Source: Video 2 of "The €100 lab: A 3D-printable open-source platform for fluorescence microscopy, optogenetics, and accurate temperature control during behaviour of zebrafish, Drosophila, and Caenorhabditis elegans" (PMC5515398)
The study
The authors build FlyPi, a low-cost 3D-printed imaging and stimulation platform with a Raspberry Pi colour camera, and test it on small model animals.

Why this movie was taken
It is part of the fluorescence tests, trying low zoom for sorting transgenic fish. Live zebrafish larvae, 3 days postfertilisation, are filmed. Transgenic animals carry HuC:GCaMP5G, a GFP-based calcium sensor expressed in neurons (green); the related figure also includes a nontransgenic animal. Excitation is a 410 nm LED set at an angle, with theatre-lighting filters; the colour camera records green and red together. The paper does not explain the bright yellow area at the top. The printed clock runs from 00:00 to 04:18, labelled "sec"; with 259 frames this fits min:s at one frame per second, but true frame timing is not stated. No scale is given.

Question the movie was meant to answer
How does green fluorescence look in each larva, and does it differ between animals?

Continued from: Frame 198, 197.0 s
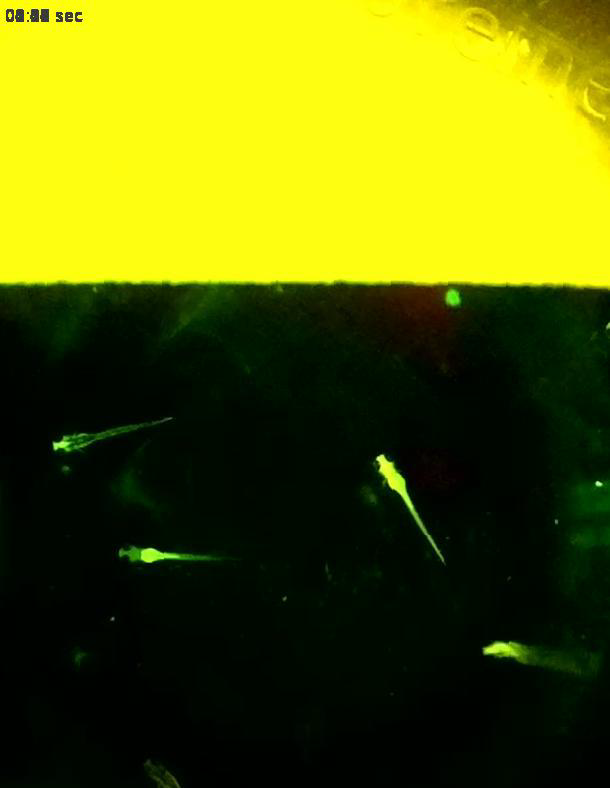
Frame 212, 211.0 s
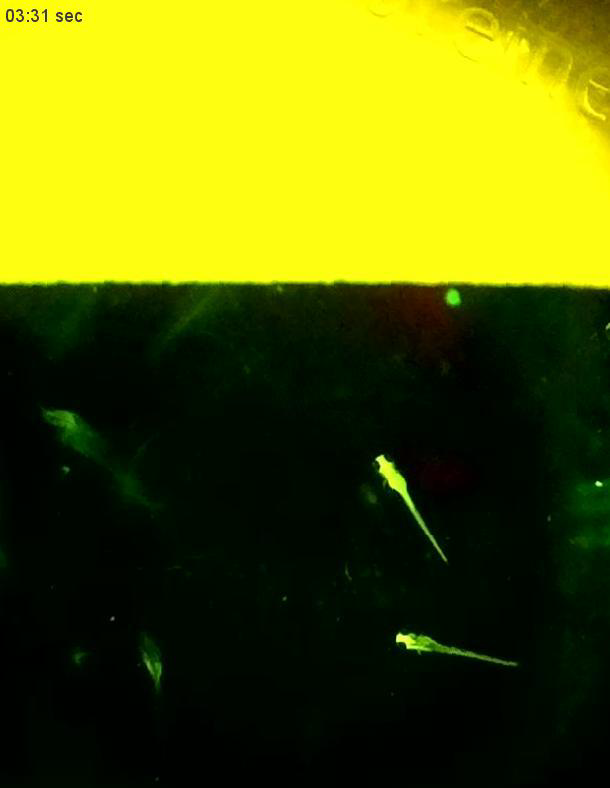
Separate swim bouts start and stop in four larvae while the lower one rests upright. Its brightness looks stable, but much of its head and belly saturates the camera, so only a large fall would show. The larva from the far edge advances in shrinking steps, its tail still smeared until about 209 s, then stops with a sharp tail by 211 s. Its head remains the brightest part during and after swimming, again fitting brain-rich GCaMP5G rather than a swim-linked calcium signal.

The larva that fled bends abruptly by 204 s and leaves head-first by about 210 s. No fish touches it, so the bout was probably spontaneous. The upper larva rests until 210 s, then swings to a new heading by 211 s, as one-sided trunk contraction would do. Its peak dims as it blurs while its summed green light does not fall, so a calcium fall is not implied. The departing neighbour's wake could have contributed, but nothing visible shows it.

The larva at the near border starts moving by 204 s and enters view, faint and mottled with no bright head, so it may be a weak or non-carrier, though blur or depth could hide its signal.

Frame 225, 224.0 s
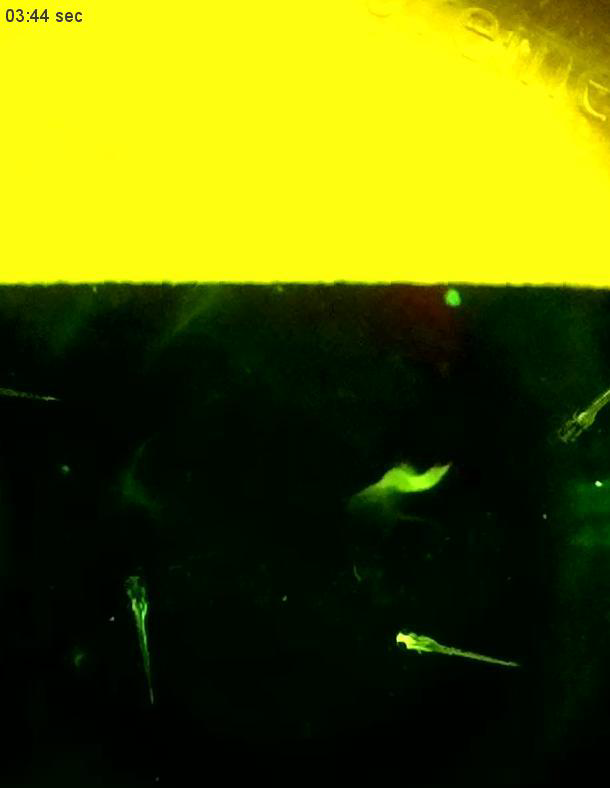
The lower larva breaks a long rest with a sudden strong bend. It lies straight and steadily bright through 222 s, then becomes a blurred S-shape by 224 s. This fits trunk muscles on both sides contracting in turn as it swings away from its heading. No fish touches it, so the bout was probably spontaneous, and its slight dimming fits light spread by motion rather than a calcium fall.

The larva from the near border ends its bout by 218 s. Its now sharp body has a dim head with dark eye patches and more signal behind them, so blur no longer explains the missing brain glow. This favours a weak or non-carrier, though depth could still matter. Another larva enters head-first from the far edge by 218 s and soon rests, also mottled without a bright brain.

The upper larva completes its turn and swims almost out of view by 215 s; its remaining tail is sharp from 220 s. The first far-edge larva rests with its head steadily brightest.

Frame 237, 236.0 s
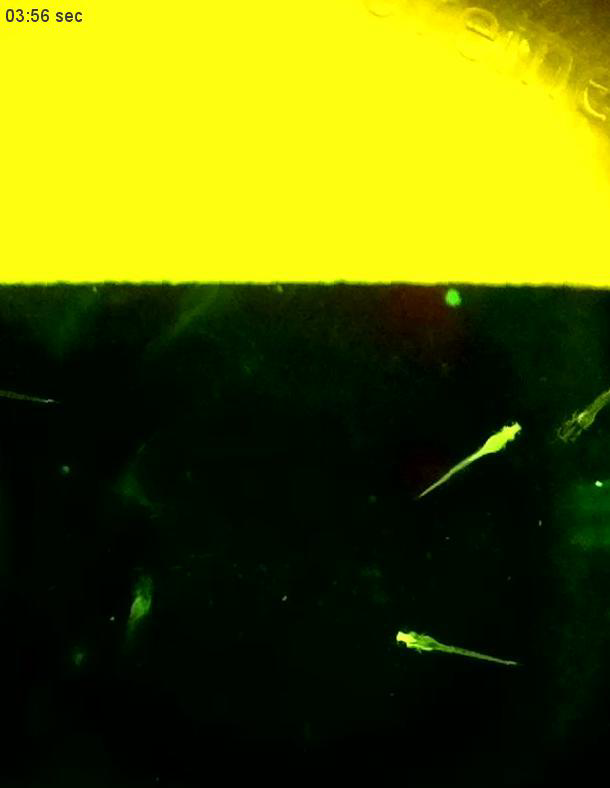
The lower larva turns its strong bend into a short swim and then rests. By 226 s its body has straightened, and it advances head-first in shrinking steps while its tail smear narrows. By 232 s the tail is sharp and the larva has stopped, as expected when alternating spinal drive fades and drag takes over. Its head and belly stay bright from beating to rest, but part of both saturates the camera, so a modest swim-linked calcium change could be hidden there.

It stops near the mottled larva from the far edge, which rests throughout with only faint outlines. Their proximity makes uneven lighting a weaker explanation for the difference and supports GCaMP5G plus yolk light in the lower larva against weak or no expression in its neighbour, though depth could contribute.

The near-border larva rests through 234 s, then blurs at 236 s, losing its eye patches and sharp tail, probably as a bout begins. No fish touches it, so the bout may be spontaneous. The bright-headed far-edge larva and the upper larva's visible tail stay still.

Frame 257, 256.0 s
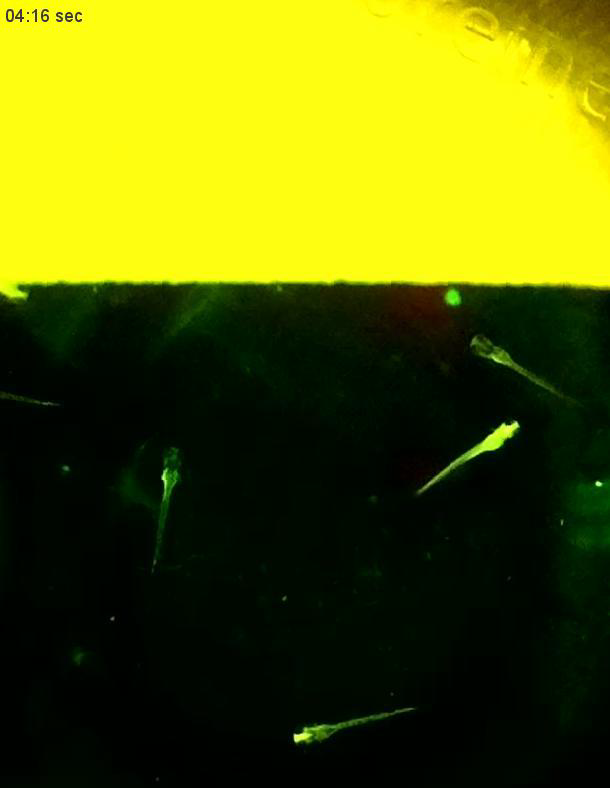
Three swim bouts run their course while the lower larva rests, and the larvae end in postures that make the fluorescence comparison clearer. The bright-headed far-edge larva bends and turns by 239 s, advances in shrinking steps with a smeared tail, and rests by 253 s. Its head is again the brightest part at rest, as brain-rich GCaMP5G predicts; its dimming mid-turn fits motion blur.

The near-border larva swims head-first and stops by 249 s. Its sharpened body again has a dim head with dark eye patches and a brighter area behind, favouring yolk autofluorescence over neuronal sensor.

The mottled larva turns and swims past the lower one by 246 s, then rests by 253 s. Now wholly in view, it too has a dim head beside its steadily bright neighbour, strengthening the case for weak or no expression, though depth remains possible. No contact is visible, so its trigger is unknown.

The upper larva's tail stays still. A bright patch emerging from the saturated area by 256 s may be another larva's head, too incomplete to genotype.

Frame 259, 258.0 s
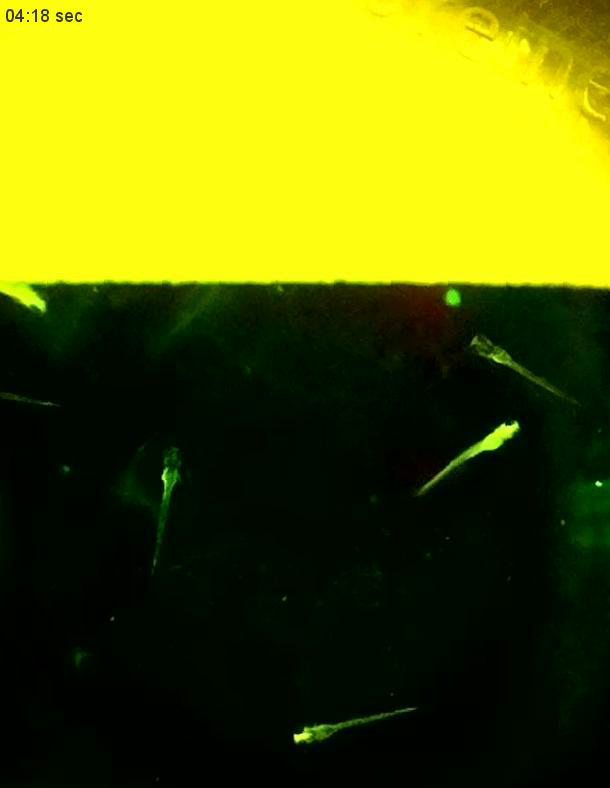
A larva is entering the dark area while the others rest. The bright patch at the edge of the saturated area lengthens into a broad, blunt-fronted body, supporting the earlier guess that it was a head. It creeps forward over only three frames with its tail hidden, so weak tail beats, a glide and drifting water cannot be told apart. Its front is intensely bright, which would fit GCaMP5G in the brain, but nearby scattered light and its incomplete outline leave its genotype open.

The four other larvae in full view and the upper larva's visible tail stay still, so motion blur cannot explain their differences. The lower larva remains bright through head and belly, and the first far-edge larva brightest at its head, as likely carriers. The near-border and mottled larvae keep dim heads with more signal behind, favouring weak or no expression plus yolk autofluorescence. Yet all larvae of this age should carry yolk, and the bulge behind these two heads is much fainter than in the larva that fled, so depth, posture or lighting must also matter. Green fluorescence thus differs between animals, but the movie itself does not confirm genotype or show a clear calcium response.

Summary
Three-day zebrafish larvae rest, then swim when spinal circuits drive alternating tail bends. In carriers, neurons make GCaMP5G under the HuC promoter, so the brain should glow most. Under 410 nm light this probably reports sensor amount more than firing, and yolk autofluorescence adds to it.

The larvae started bouts at different times. One crossed from the saturated area into the dark at 83–93 s. The lower larva bent or turned at 27, 75, 143, 168, 184 and 224 s. It tilted onto its side during several rests, and the bouts at 27, 75 and 184 s returned it upright. It lay against a faint newcomer until 142 s before the bend at 143 s. The upper larva turned at 211 s and mostly left view by 215 s. Others entered from about 173 s, though some may be returning animals. By 258 s the larvae in full view rested. In the strongest bends (143, 211, 224 s) peak brightness fell while summed green light did not, so blur explains the dimming. Clock times probably count frames rather than seconds.

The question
The movie answers this partly. Fluorescence clearly differs between animals, but genotype is never confirmed. The upper larva (0, 93, 155 s) and the first far-edge larva (211, 258 s) are brightest at the head with a dimmer trunk, and the lower larva is bright through head, belly and trunk (0–258 s). These are likely carriers. The larva from the saturated area (93, 197 s), and the near-border and mottled larvae (258 s), have dim heads with more signal behind, suggesting yolk light with little or no sensor. A larva with GFP only in its heart, filmed in the same study, likewise has a dark head and a strongly glowing belly. The resting comparison at 258 s is best, because blur cannot explain it. Limits remain: about a third of the lower larva's head and belly saturates the camera, the red-to-green ratio of one larva changes as it moves, so hue does not separate yolk from sensor, and the glow behind the head is weak in some animals that should all have yolk. Depth, posture and angled light must contribute.

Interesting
1. In two likely carriers, glow peaks at the very front of the head (93, 211, 258 s) rather than evenly over the brain. Forebrain or olfactory neurons could contribute, or pigment could mask the brain behind them, or angled light could favour the snout. My confidence is low. Confocal imaging of mounted, genotyped siblings, with and without pigment, would separate these.

2. The lower larva rolls onto its side while still (62–74, 155–167, 177–183 s) and swims upright again in some bouts (27, 75, 184 s), though not at 168 s. Gravity may tip a larva without an inflated swim bladder, and vestibular reflexes during swimming may right it. I am fairly sure of the pattern in this one fish and unsure of the cause. Side-view filming before and after swim bladder inflation, with and without otoliths, would test it.

3. Two larvae touched quietly for about 32 frames, then both moved abruptly at 143 s. The touch-evoked C-start can habituate at this age [PMC6449028], so habituation followed by one fish startling the other is possible, but coincidence is too. My confidence is low. Many tracked pairs with true timestamps, with and without lateral-line ablation, would test it.

